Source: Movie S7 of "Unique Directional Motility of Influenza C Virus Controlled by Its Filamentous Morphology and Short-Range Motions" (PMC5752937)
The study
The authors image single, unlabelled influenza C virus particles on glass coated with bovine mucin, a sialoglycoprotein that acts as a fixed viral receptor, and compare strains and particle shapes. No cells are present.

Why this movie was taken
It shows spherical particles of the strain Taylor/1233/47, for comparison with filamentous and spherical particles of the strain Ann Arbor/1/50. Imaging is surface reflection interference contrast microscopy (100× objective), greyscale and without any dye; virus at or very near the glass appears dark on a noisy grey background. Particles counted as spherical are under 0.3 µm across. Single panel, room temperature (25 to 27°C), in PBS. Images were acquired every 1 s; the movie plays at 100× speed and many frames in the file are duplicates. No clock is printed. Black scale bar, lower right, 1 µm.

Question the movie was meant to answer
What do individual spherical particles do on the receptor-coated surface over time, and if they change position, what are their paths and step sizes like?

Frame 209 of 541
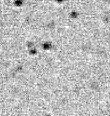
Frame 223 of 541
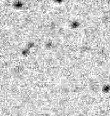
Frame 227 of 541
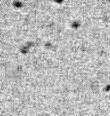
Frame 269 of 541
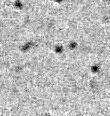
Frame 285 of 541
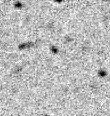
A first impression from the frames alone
A mobile virion circles a stationary neighbour at near-constant distance for about 100 images. Seen: in the sheets the mobile partner lies just below the stationary one (209, 217), then below-left (223-269), left (285, 294) and upper-left (309). That is roughly a 120° clockwise swing. By eye the centre distance stays about 0.3-0.4 µm, while the stationary partner hardly moves. The notes report the axis changes one at a time and do not join them into one continuous orbit. Inference: a free walker would be expected to leave over this time, so something may keep it at the rim of the pinned virion. Candidates are HEF binding sugars on the neighbour, mucin strands shared by both particles, or a ring of intact receptors around the pinned one. Overlapping images bias the distance, and chance lingering is possible.

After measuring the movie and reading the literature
Moving virus arcs past a stuck neighbour
In one pair of influenza C viruses, a slow particle crept about a third of a turn around a stuck neighbour, 0.22-0.43 micrometres away, for two minutes, and this single case is too weak to tell chance lingering from the two being held together.

The needed tests first. Receptor imaging, two-colour virions and an HEF inhibitor cannot be run on these files, so the cause is untested. The test that could be run, dwell against simulated walkers, splits: a stay this long is moderately common with this virion's own steps and uncommon with steps from all virions.

What is seen, in one pair: two virions appear about 0.8 µm apart near frame 166 and close to about 0.2 µm by 193-195. One, apparently the left-hand particle, stops at a previously empty site, where a spot remains to the last frame. Two-spot fits show the other swinging 118-120° clockwise, from below to upper left, between frames 198 and 319. Synthetic pairs are recovered within about 22 nm, and drift is about 29 nm.

The distance is not constant: mean 319 nm, range 222-428. The turn comes in bursts, with 62% of steps clockwise, so 'orbit' is too strong. The mobile spot is gone from frame 320 while still about 0.42 µm from its partner; it was not seen to walk away.

Does anything hold it? Radial wandering levels off near 70 nm while tangential wandering reaches about 300 nm, as a loose tether would give. With its own steps, 13-19% of block-resampled walkers stay throughout, but these steps may already include an effect of the neighbour. With pooled steps, the joined 132-frame stay has a probability of 1-6%, and stay plus arc is about 1%. Those count against my chance reading. They come from one event picked afterwards among 8 distinct encounters, and 0 of the other 7 had an unusual dwell, although track breaks weaken that count. Two of 13 mobile tracks are nearly as slow, and virions near neighbours are not slower overall.

In S6, one Ann Arbor sphere rounds a stationary one through 62° at 358±41 nm over 62 frames and moves on; that dwell is ordinary.

Most distances exceed 0.29 µm, and particles in Fig 4D look mostly 0.15-0.3 µm, so steady direct contact is doubtful. An esterase-made receptor pattern, which the authors propose for single virions, remains open.

The paper reports no pair behaviour, and limited searches found none elsewhere. I favour ordinary receptor-exchange crawling by a slow virion past one that became stuck, at about 65%. Many encounters with matched walkers would decide it.

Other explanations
1. Retention near the neighbour by HEF-sugar binding or shared mucin (about 18%). For: the low pooled-step probabilities, radial plateau, and a stay that never ended by walking off. Against: one event, chosen afterwards; 13-19% from own steps; distance jumps between 0.22 and 0.43 µm. By eye most Taylor particles in Fig 4D are about 0.15-0.3 µm, so direct contact fits the closer frames better than the 0.3-0.43 µm ones.
2. Local receptor pattern: a mucin patch, or receptors cleaved inside the arc (about 12%). For: the paper proposes esterase-made receptor gradients; the mobile particle's bearing had already swung from 14° at frame 179 to 76° at 197, while its partner was still arriving. Against: no receptor image, so untested.
3. Identity swap or one bent filament (about 3%): the pair arrived as two spots 0.8 µm apart and two were still resolved, about 0.42 µm apart, at 319. A swap at 191-195 would not change the 198-319 arc.
4. Drift, overlap or fit artefact (about 2%): excluded by checks.

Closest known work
Nearest opened: PMC5752937 (source), same virus and assay, random receptor-exchange crawling of single particles. Left as new: only one measured two-virion passage with an arc, and a partner that became pinned.
PMC5366856 (opened, searched passages): influenza A crawling and gliding on fetuin; immobile virions commoner at high receptor density, in line with the pinned partner; no match for collide, neighbour, aggregate, cluster, contact, circular or orbit.
PMC10214370 (opened, keyword passages only): receptor-density-dependent motility and slow populations; no pair circling in those passages.
PMC6107293 and PMC10079232 (search listing only, not opened): virion rolling or motility by biolayer interferometry.

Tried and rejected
My first draft said no encounter was unusual and that the virion left unaided. Both were wrong for the target: the linker had split it in two (188-234 and 283-319), the joined stay is uncommon (P 0.011-0.064), and the particle vanished rather than walking off. Slowing near neighbours as a sign of binding: not found in pooled tracks. Tests that cannot be run here: HEF inhibitor, two-colour virions, receptor imaging. Not done: a null with directional persistence longer than 30 frames, and pair tracking in S1, S2 and S8.

